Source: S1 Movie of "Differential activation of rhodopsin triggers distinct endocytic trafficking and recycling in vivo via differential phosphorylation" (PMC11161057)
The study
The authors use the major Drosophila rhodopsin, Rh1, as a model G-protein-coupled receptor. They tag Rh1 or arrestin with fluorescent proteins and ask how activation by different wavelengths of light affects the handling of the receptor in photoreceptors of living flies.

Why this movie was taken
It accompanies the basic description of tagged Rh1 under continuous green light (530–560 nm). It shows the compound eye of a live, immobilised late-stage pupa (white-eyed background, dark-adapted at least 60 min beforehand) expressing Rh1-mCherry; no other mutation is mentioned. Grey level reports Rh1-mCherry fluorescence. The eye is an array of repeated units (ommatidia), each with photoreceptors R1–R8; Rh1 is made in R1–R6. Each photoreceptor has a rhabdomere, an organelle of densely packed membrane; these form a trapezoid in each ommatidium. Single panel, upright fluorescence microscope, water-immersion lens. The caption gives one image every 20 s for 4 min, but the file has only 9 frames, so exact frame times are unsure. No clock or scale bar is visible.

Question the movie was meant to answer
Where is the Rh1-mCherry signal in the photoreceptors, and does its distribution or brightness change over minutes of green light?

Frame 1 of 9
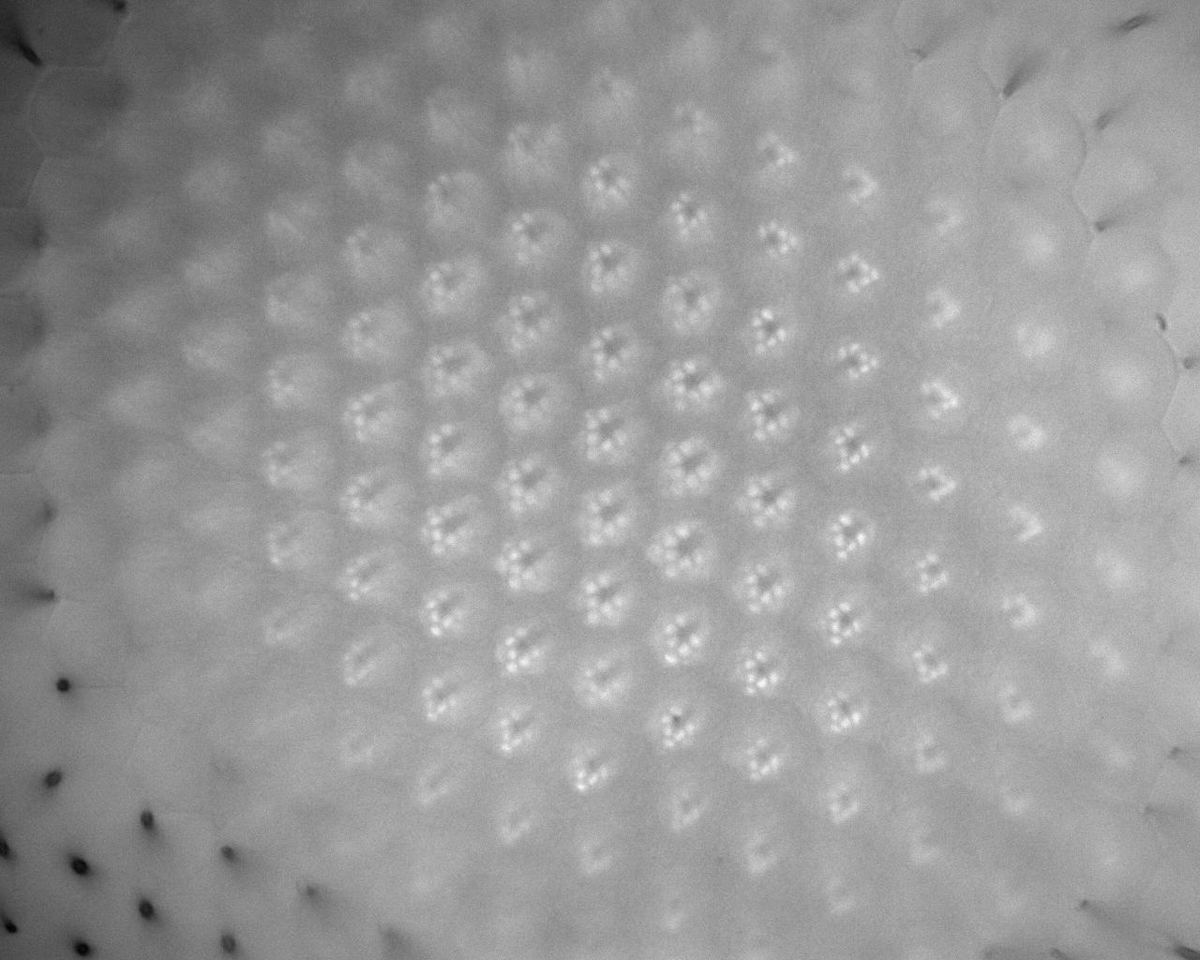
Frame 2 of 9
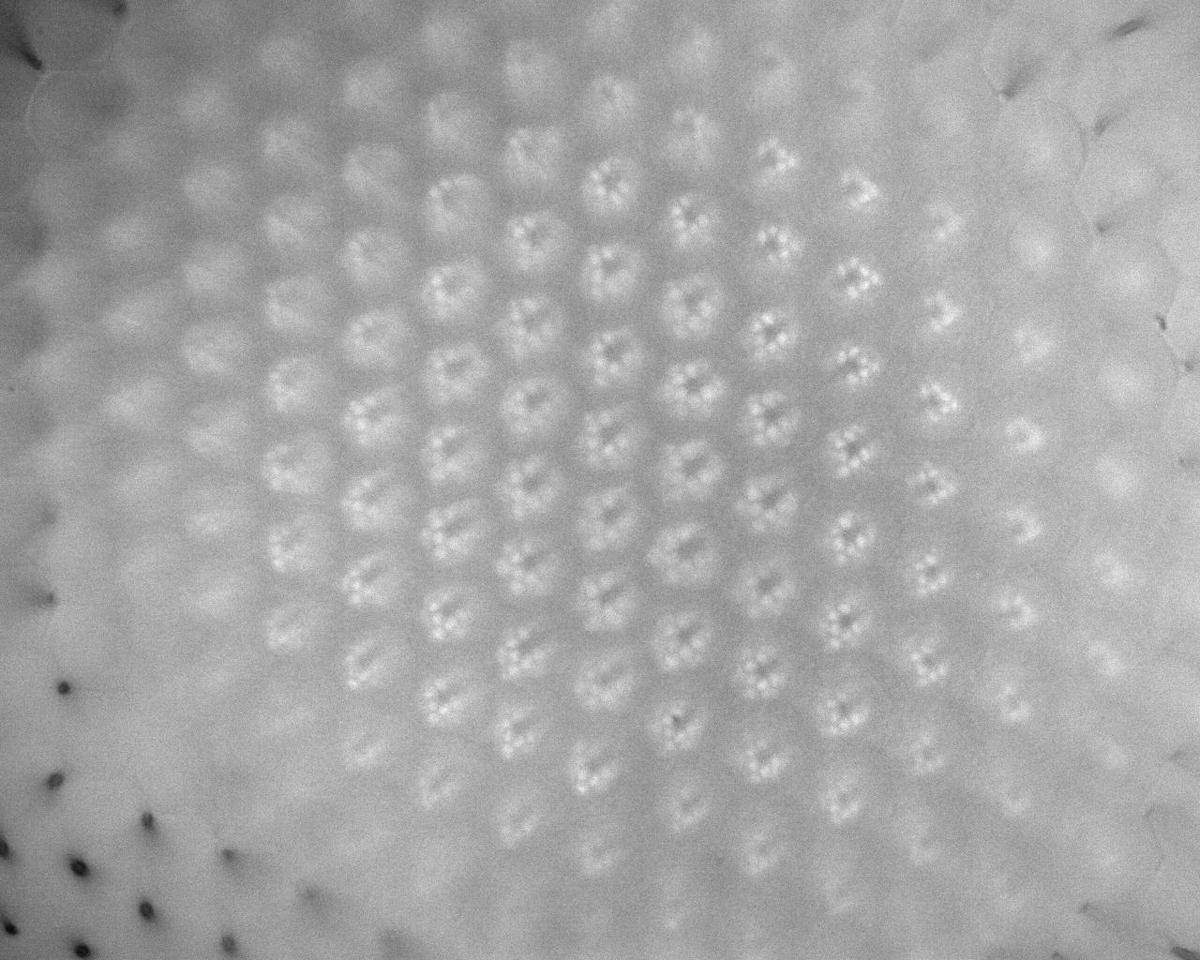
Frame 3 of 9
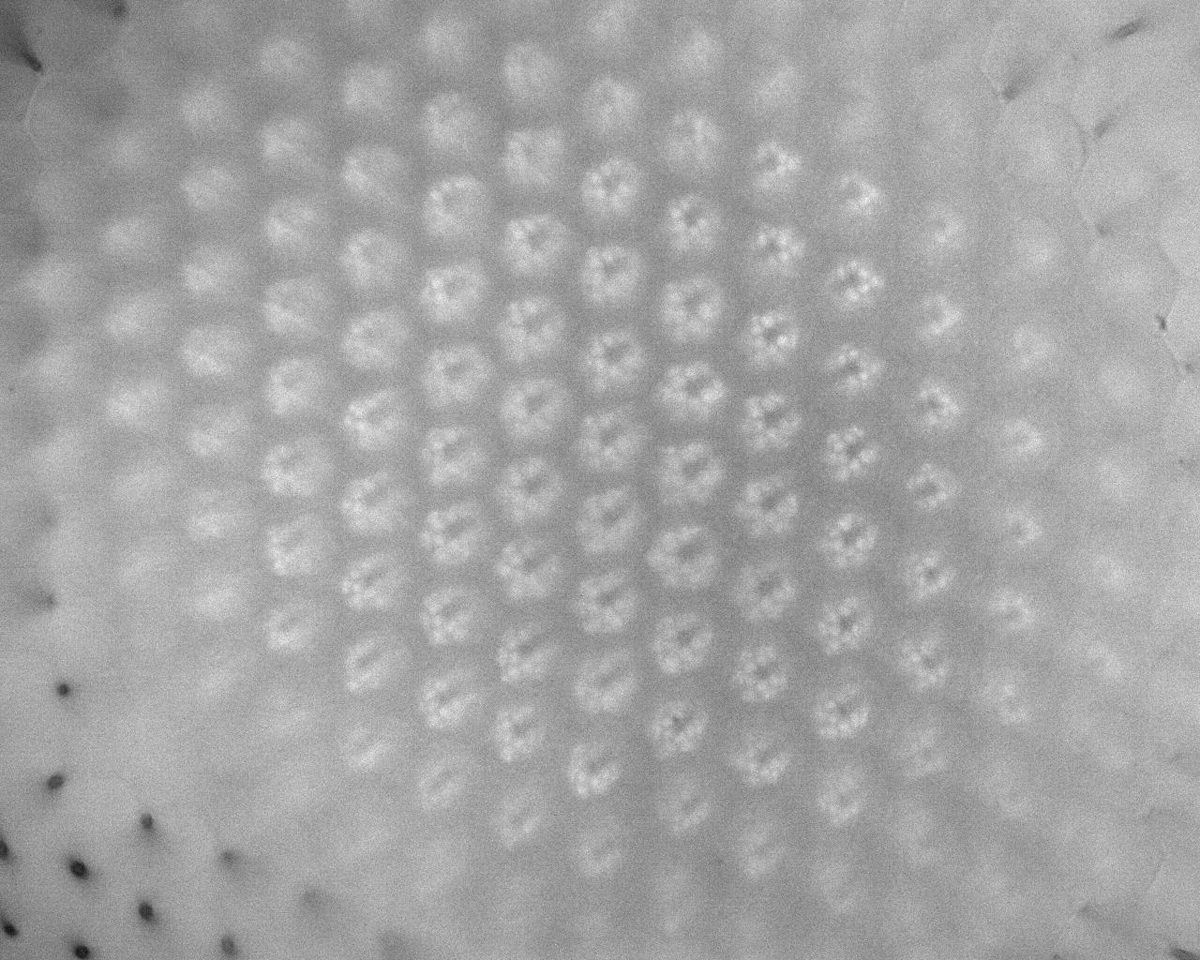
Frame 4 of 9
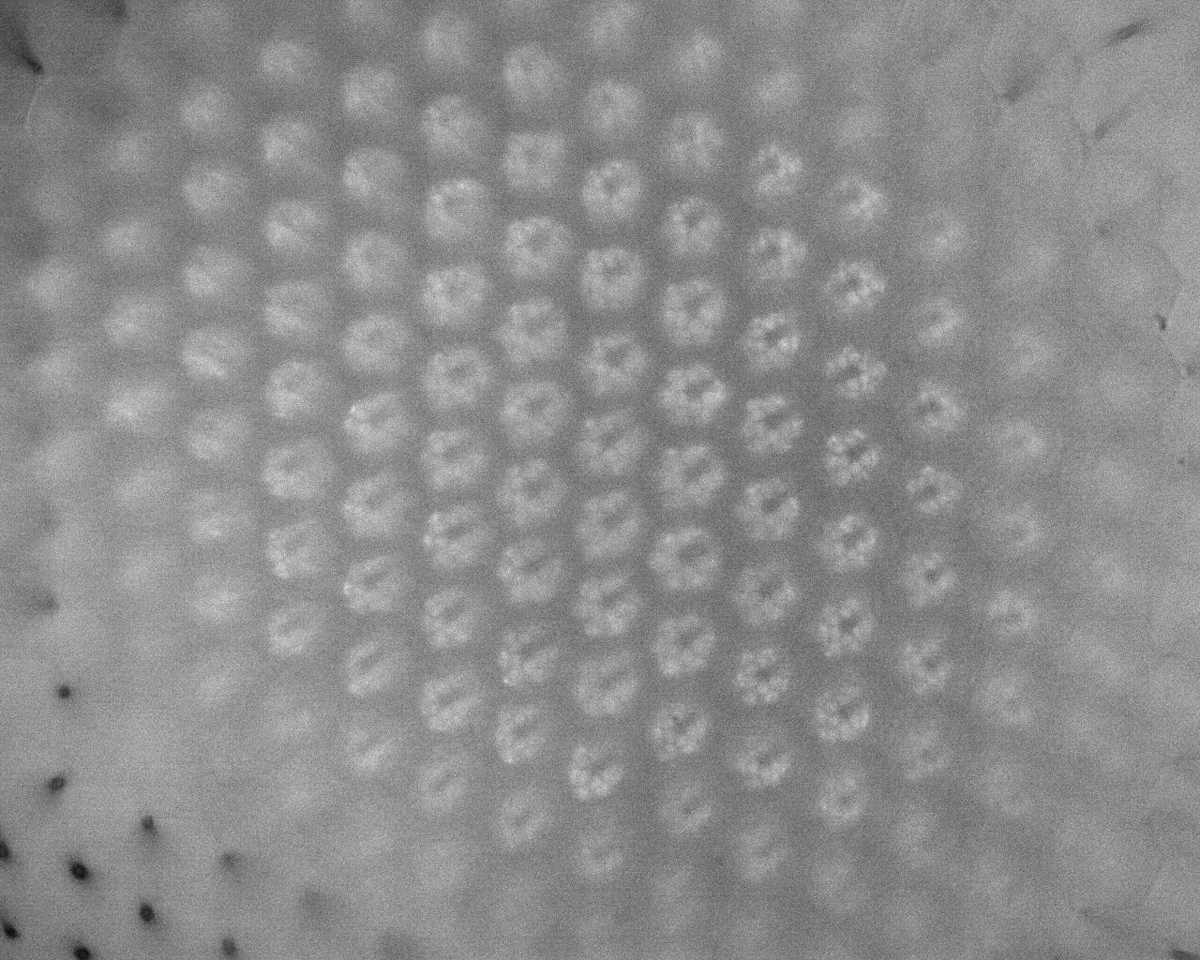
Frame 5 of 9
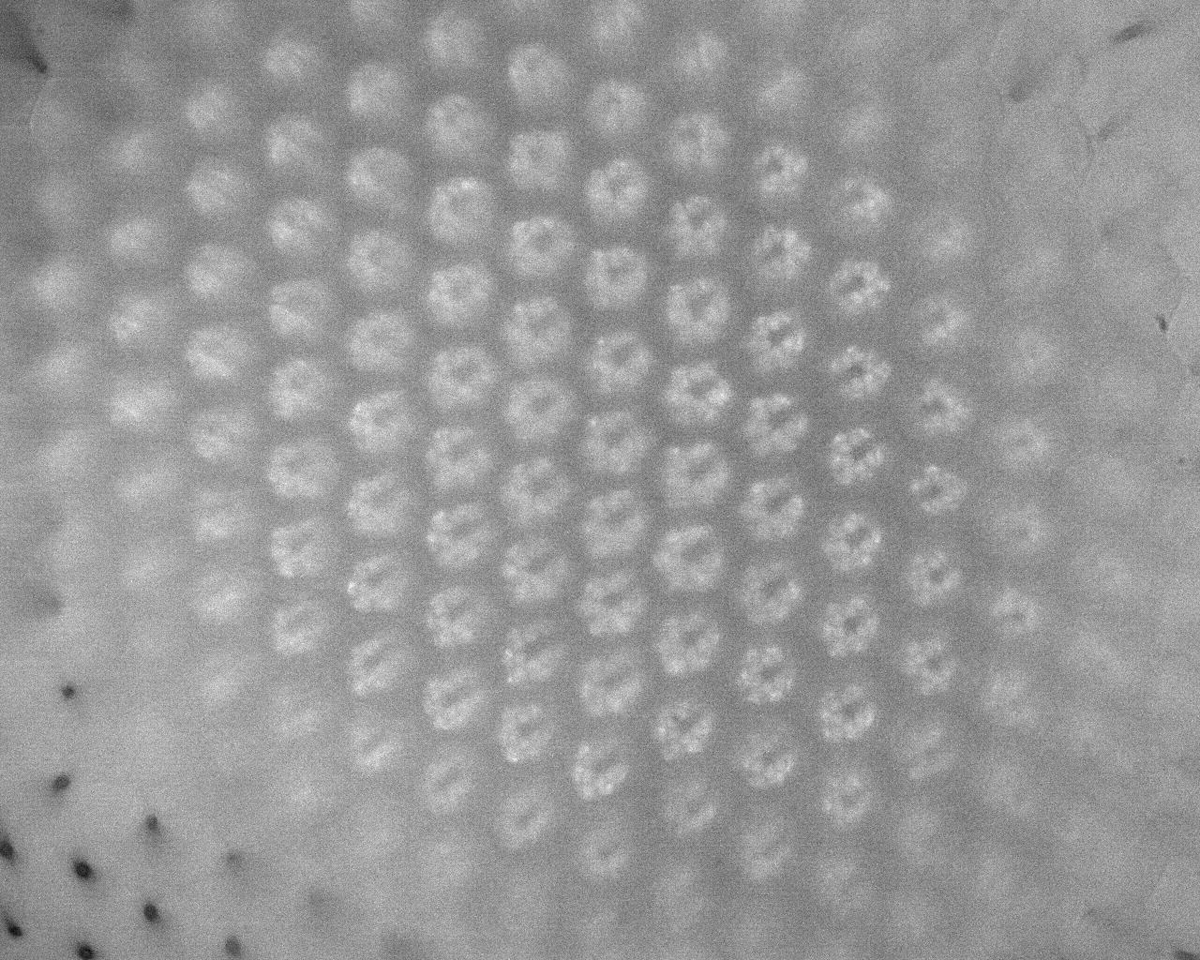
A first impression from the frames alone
Rh1-mCherry changes quickly from crisp rhabdomere dots to a mottled cell-body ring, then the change slows. In frame 1 the receptor lies in separate rhabdomere dots. By frame 3 the dots are weaker and the clusters fill in, and by frames 4–5 most central ommatidia are broad mottled rings, with little change over the next two frames. From established knowledge, light-activated Rh1 can be endocytosed, and green light both activates Rh1 and returns metarhodopsin to rhodopsin. Inference: an early burst of uptake, limited by photoconversion, would give this fast-then-slow course. No receptor is seen leaving a rhabdomere, and bleaching of rhabdomeric mCherry could follow a similar course.

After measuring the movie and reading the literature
Tagged rhodopsin dots fade quickly, then more slowly
Under steady green light the tagged fly rhodopsin changes from sharp dots to a mottled ring within a few frames and then changes more slowly; the source paper already plots this course, and this movie alone cannot separate receptor uptake from bleaching and focus change.

First, what could not be shown. There is one movie, no raw intensities, no z-stack and no non-activating Rh1 control. The defocus test I could run went against a clean reading of frames 1-4: frame 1 blurred by 6 pixels gives the dot/annulus ratio (1.91) and pattern correlation (0.71) of frame 4.

The described change is nonetheless there. In 53 aligned ommatidia the dot/annulus ratio fell from 2.72 to 1.91 over frames 1-4 in 52 of 53, then to 1.62 by frame 9 in 50 of 53; the early fall was faster in 48 of 53. Noise alone leaves the ratio at 2.64. The late mottled pattern is stable: frame 8 correlates 0.85 with frame 9 and 0.47 with frame 1. Of 141 outer foci, 122 persist in frame 9, but only 63 are clearly new since frame 1 and 42 were already bright.

The movie also misleads. Each frame fills the grey range while noise grows, so I infer that a dimming signal was stretched. Cell-body signal rises on screen but falls after dividing by noise (20.5 to 3.2; from frame 2, 11.3 to 3.2). The fold is unsafe because frame 1 is compressed differently. Focus or tilt moved: the left strip sharpened while none of 53 ommatidia at x>450 did. The mean dot radius barely changed.

The source paper reports this change. Fig 4C-E shows it and Fig 4G plots a steep fall that levels off; the text gives about three minutes to steady state. Fig 5 shows the same loss in shi-ts, rdgA and arrestin mutants, which the authors read as dynamin-independent uptake. Bleaching would look the same: every tested green-light genotype in Table 1 is positive, 13 of 13, and 'bleach' gives no hit in the text.

Against bleaching or blur alone are the new foci, the return of dots after 2-5 minutes of dark, and RdgC-mCherry moving only when Rh1 can be phosphorylated (Fig 8), which is indirect. I favour real redistribution (0.6 as a substantial part) mixed with dimming and focus drift. Uptake itself is not seen here, and photoconversion as the limiting step is untested.

The finding is in the source paper. What is left is a caution about how much of the decay is bleaching; raw stacks with a non-activating control would settle it.

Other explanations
1. mCherry bleaching, faster in the rhabdomere. FOR: noise-inferred dimming of both dots and annulus has the same time course; Fig 4G measures only rhabdomere intensity; in Table 1 every tested genotype under green light is scored positive for Rh1-mC (13 of 13: 7 pupal, 6 adult), so no green-light negative control is tabulated; 'bleach' gives no hit in the text. AGAINST: new foci (63 of 141), dark return of dots (panels may be rescaled), Fig 8 phosphorylation dependence (indirect, another protein). Main cause 0.2; contributor 0.85.
2. Focus or tilt change. FOR: blurred frame 1 reproduces frame 4's ratio and correlation; left ommatidia sharpen and bristle contrast shifts. AGAINST: fall in all 53 ommatidia at x>450 over frames 1-5; same end state in several still figures; new stable foci. Main cause 0.13; contributor 0.7.
3. Display scaling or noise alone. AGAINST: ratio is gain-free and the noise control leaves 2.64. 0.02. Scaling does explain the apparent rise of cell-body brightness.
4. Photoconversion-limited burst. No specific evidence; bright wide-field light would be expected to reach pigment equilibrium in less than minutes (general knowledge, dose unmeasured). 0.05.

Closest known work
Nearest: PMC11161057 (source, opened). Same movie, same change and same fast-then-slow curve; it attributes it to dynamin-independent endocytosis and the text has no hit for bleaching. What is left as new: only the measured caution about per-frame rescaling, dimming and focus in the movie.
PMC9740569 (opened, passages): review of Rh1 phosphorylation and arrestin/dynamin-dependent endocytosis; passages read give no live green-light time course.
PMC4004542 (opened with find words, no match; abstract in search): Rh1 internalised on light and recycled by retromer; no matching live kinetics found.
PMC13034455, PMC4169462, PMC3821618 (opened, passages): mCherry biexponential bleaching, FP photoswitching, mCherry flickering; same principle as rival 1, different systems and light.
PMC3541268, PMC4732287, PMC5536888 (search abstracts only, not opened): genes for light-induced Rh1 endocytosis.

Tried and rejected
Raw displayed intensity (frames stretched differently). Display-unit dot amplitude: 16.6, 13.5 (frame 4), then about 14-15, so it partly recovers and does not follow the ratio. Noise-corrected structure/body ratio (61 ommatidia): 0.247 to 0.182 by frame 4, then flat at 0.179-0.189, a firmer plateau than the dot-mask ratio gives. Mean radius of bright dots barely changed (14.1 to 15.2), which does not support a large outward shift. Photon-transfer gain for frame 1 is unreliable. A check returned no output and was rerun as a check. Blur control did not separate frames 1-4.

